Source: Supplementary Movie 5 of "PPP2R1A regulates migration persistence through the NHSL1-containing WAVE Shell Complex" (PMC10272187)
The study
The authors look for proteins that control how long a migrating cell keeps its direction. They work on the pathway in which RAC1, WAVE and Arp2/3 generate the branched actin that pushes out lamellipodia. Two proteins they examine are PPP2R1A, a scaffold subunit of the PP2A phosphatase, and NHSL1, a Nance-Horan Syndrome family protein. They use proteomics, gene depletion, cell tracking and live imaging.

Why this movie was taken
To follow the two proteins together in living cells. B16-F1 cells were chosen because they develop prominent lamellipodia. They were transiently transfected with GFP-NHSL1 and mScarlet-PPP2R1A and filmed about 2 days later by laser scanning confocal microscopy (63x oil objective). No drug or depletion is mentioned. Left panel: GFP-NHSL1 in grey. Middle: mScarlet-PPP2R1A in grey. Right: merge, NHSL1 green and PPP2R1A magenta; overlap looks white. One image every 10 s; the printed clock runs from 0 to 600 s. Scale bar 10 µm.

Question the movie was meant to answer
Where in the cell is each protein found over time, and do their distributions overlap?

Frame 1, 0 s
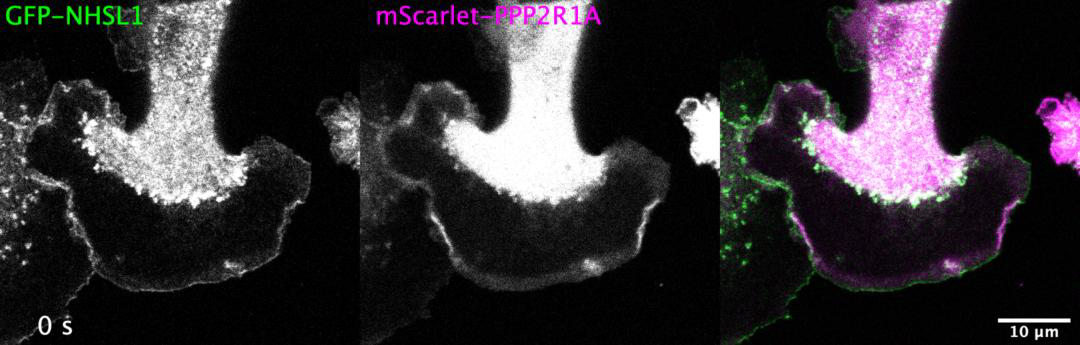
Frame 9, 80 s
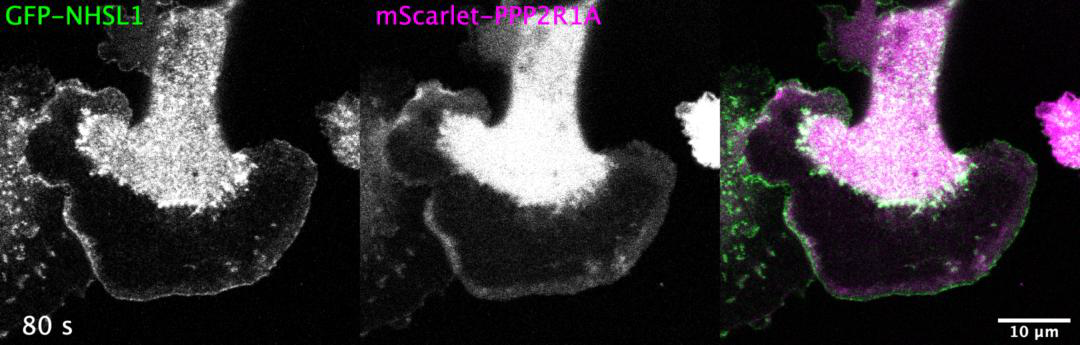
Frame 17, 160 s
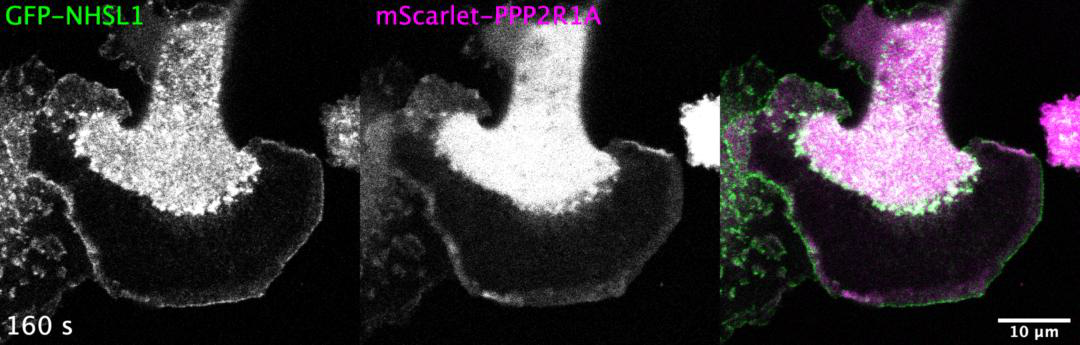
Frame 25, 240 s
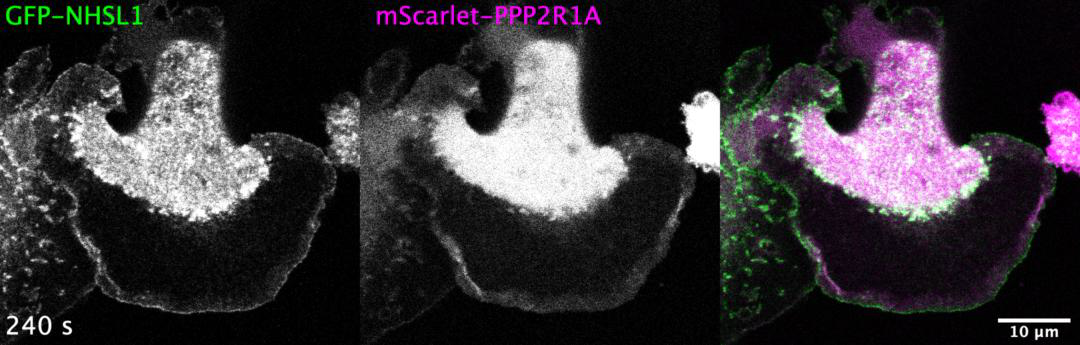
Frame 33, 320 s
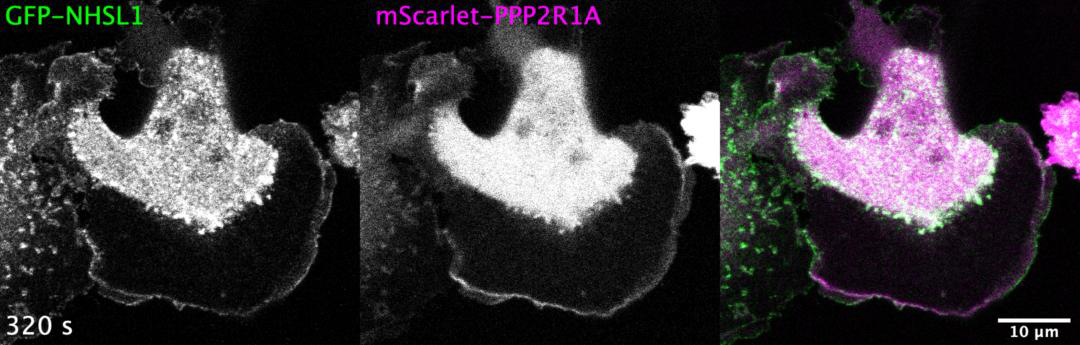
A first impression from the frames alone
Repeated double-edge protrusion: new NHSL1-rimmed lamellipodium emerges outside an old edge that persists inside the cell. Seen: on the free flank at 10-80 s, rear corner at 180-200 s, upper flank at 310-320 s, most of the front at 340-400 s, and flank and front at 510-600 s, a new edge grows 1-4 µm beyond an older line carrying both proteins. The old line stays nearly fixed or slips slightly inward, then beads and fades. The NHSL1 rim therefore does not just move forward: a second NHSL1-positive edge forms while the first still exists. Established: ruffles form when lamellipodia lift and fold back. Inference: the new sheet grows from under the fold, so NHSL1 may be recruited anew to the basal edge instead of being handed over.

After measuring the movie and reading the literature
New cell edge emerges outside a ruffling one
In one crawling cell, the front repeatedly grows a fresh edge outside an old one that lingers and breaks into spots, with the protein NHSL1 on both; this looks like ordinary membrane ruffling, and the paper's own kymograph of this cell already shows it.

What this movie cannot test comes first: there is one optical section, one cell with tagged NHSL1, no actin label and no photoconversion. Lifting of the old edge and the source of NHSL1 on the new one are inferences.

What is seen is clear. For long stretches a single thin NHSL1 rim moves outward. Then a stretch of edge stalls, usually retreats and brightens, and a new rim appears outside it. For tens of seconds the lamellipodium has two outlines, both NHSL1-positive, enclosing a lens-shaped strip; the inner one beads and fades. The first reader's places and times are all confirmed. Double edges occupy 34%, 27.5% and 30% of the front in the three active periods and 2.4% while the same cell protrudes smoothly. Drift and repeated frames do not account for it.

The best explanation is peripheral ruffling followed by re-growth. In 6 of 8 events the edge retreats at least 0.5 µm before the new edge forms. Two of 8 do not, and 23 of 58 single rays show none. After the split the old line is mostly stationary: 2 of 7 events clearly slip inward, 2 drift outward and 3 hardly move. A flat in-plane split therefore stays possible. Movie 6, without tagged NHSL1, seems by eye to show a smaller version, but my detector did not flag those frames. The FRAP movies are too short.

On NHSL1 the first reader's inference gains some support. In 8 of 8 events the summed peaks rise and the old line keeps at least 70% of its earlier peak, so it is not emptied into the new edge. The detector favours such cases, and one kymograph ray shows a falling sum. The paper's FRAP shows most edge NHSL1 exchanging within seconds, so loading a second edge is expected.

The source paper plots the event without discussing it in the passages read: the Fig. 4a kymograph comes from this cell. Neither the supplementary legends nor the passages of the review file add to it. Ruffling, withdrawal and re-growth are known, backward-moving ruffles too, and NHSL1 at B16-F1 edges is known. What remains is modest: in this cell PPP2R1A relative to NHSL1 is higher on the old line in 8 of 8 events, which edge-on geometry may explain.

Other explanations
1. Flat split in one plane, the old tip complex left in the sheet while assembly restarts ahead, about 15%. For: the inner line is sharp in the same optical section and mostly stationary; 2 of 8 events lack retraction. Against: retraction and brightening first in 6 of 8. Needs z-stacks; not runnable.
2. Wholesale hand-over of NHSL1 from old to new edge, below 5%: the old line keeps 0.70-1.92 of its peak in 8 of 8 events. A partial transfer is not excluded (4 of 8 below 0.9).
3. An NHSL1-overexpression effect on how often it happens: NHSL1 reduces lamellipodial stability in PMC8478917; the detector gives 15.9% here and 4.0% in Movie 6, but detector, marker and cell differ, one cell each. Untested.
4. Imaging or processing artefact, below 2%: drift and repeats excluded; gaps open laterally in both channels.

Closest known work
Nearest: PMC2535565 (opened): ruffling and withdrawal followed by re-growth of the lamellipodium, in kymographs. Same cycle; other cells, no NHSL1.
PMC8478917 (opened): NHSL1 at the very edge of protruding B16-F1 lamellipodia, reducing their stability. Same protein and cell line; no second edge in passages read.
PMC11507850 (opened): review; linear ruffles fold backward, move inward and fade. No NHSL1 in passages read.
PMC4029798 (opened): extended lamellipodium curls up its edge; WAVE2 at extending edges. No second edge tracked in passages read.
PMC8042924: abstract only, Rac1-driven ruffles.
Left as new: NHSL1 on both edges at once, with PPP2R1A relatively higher on the old one, in one cell.

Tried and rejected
My earlier statement that the old line is swept rearward after the split: rejected, speeds are mixed. Single-ray NHSL1 sums were mixed; the event-level test replaced them. A 140-degree detector gave false doubles at the neighbour and debris, so angles were restricted. The Movie 6 detector missed the events seen by eye. Reading the higher PPP2R1A on the old line as recruitment: a sheet seen edge-on would explain it too. Seven searches (18, 19, 24, 25, 30, 31, 37) returned no paper, in titles and openings, that tracks NHSL1 through ruffle and re-extension; this is weak evidence of absence.

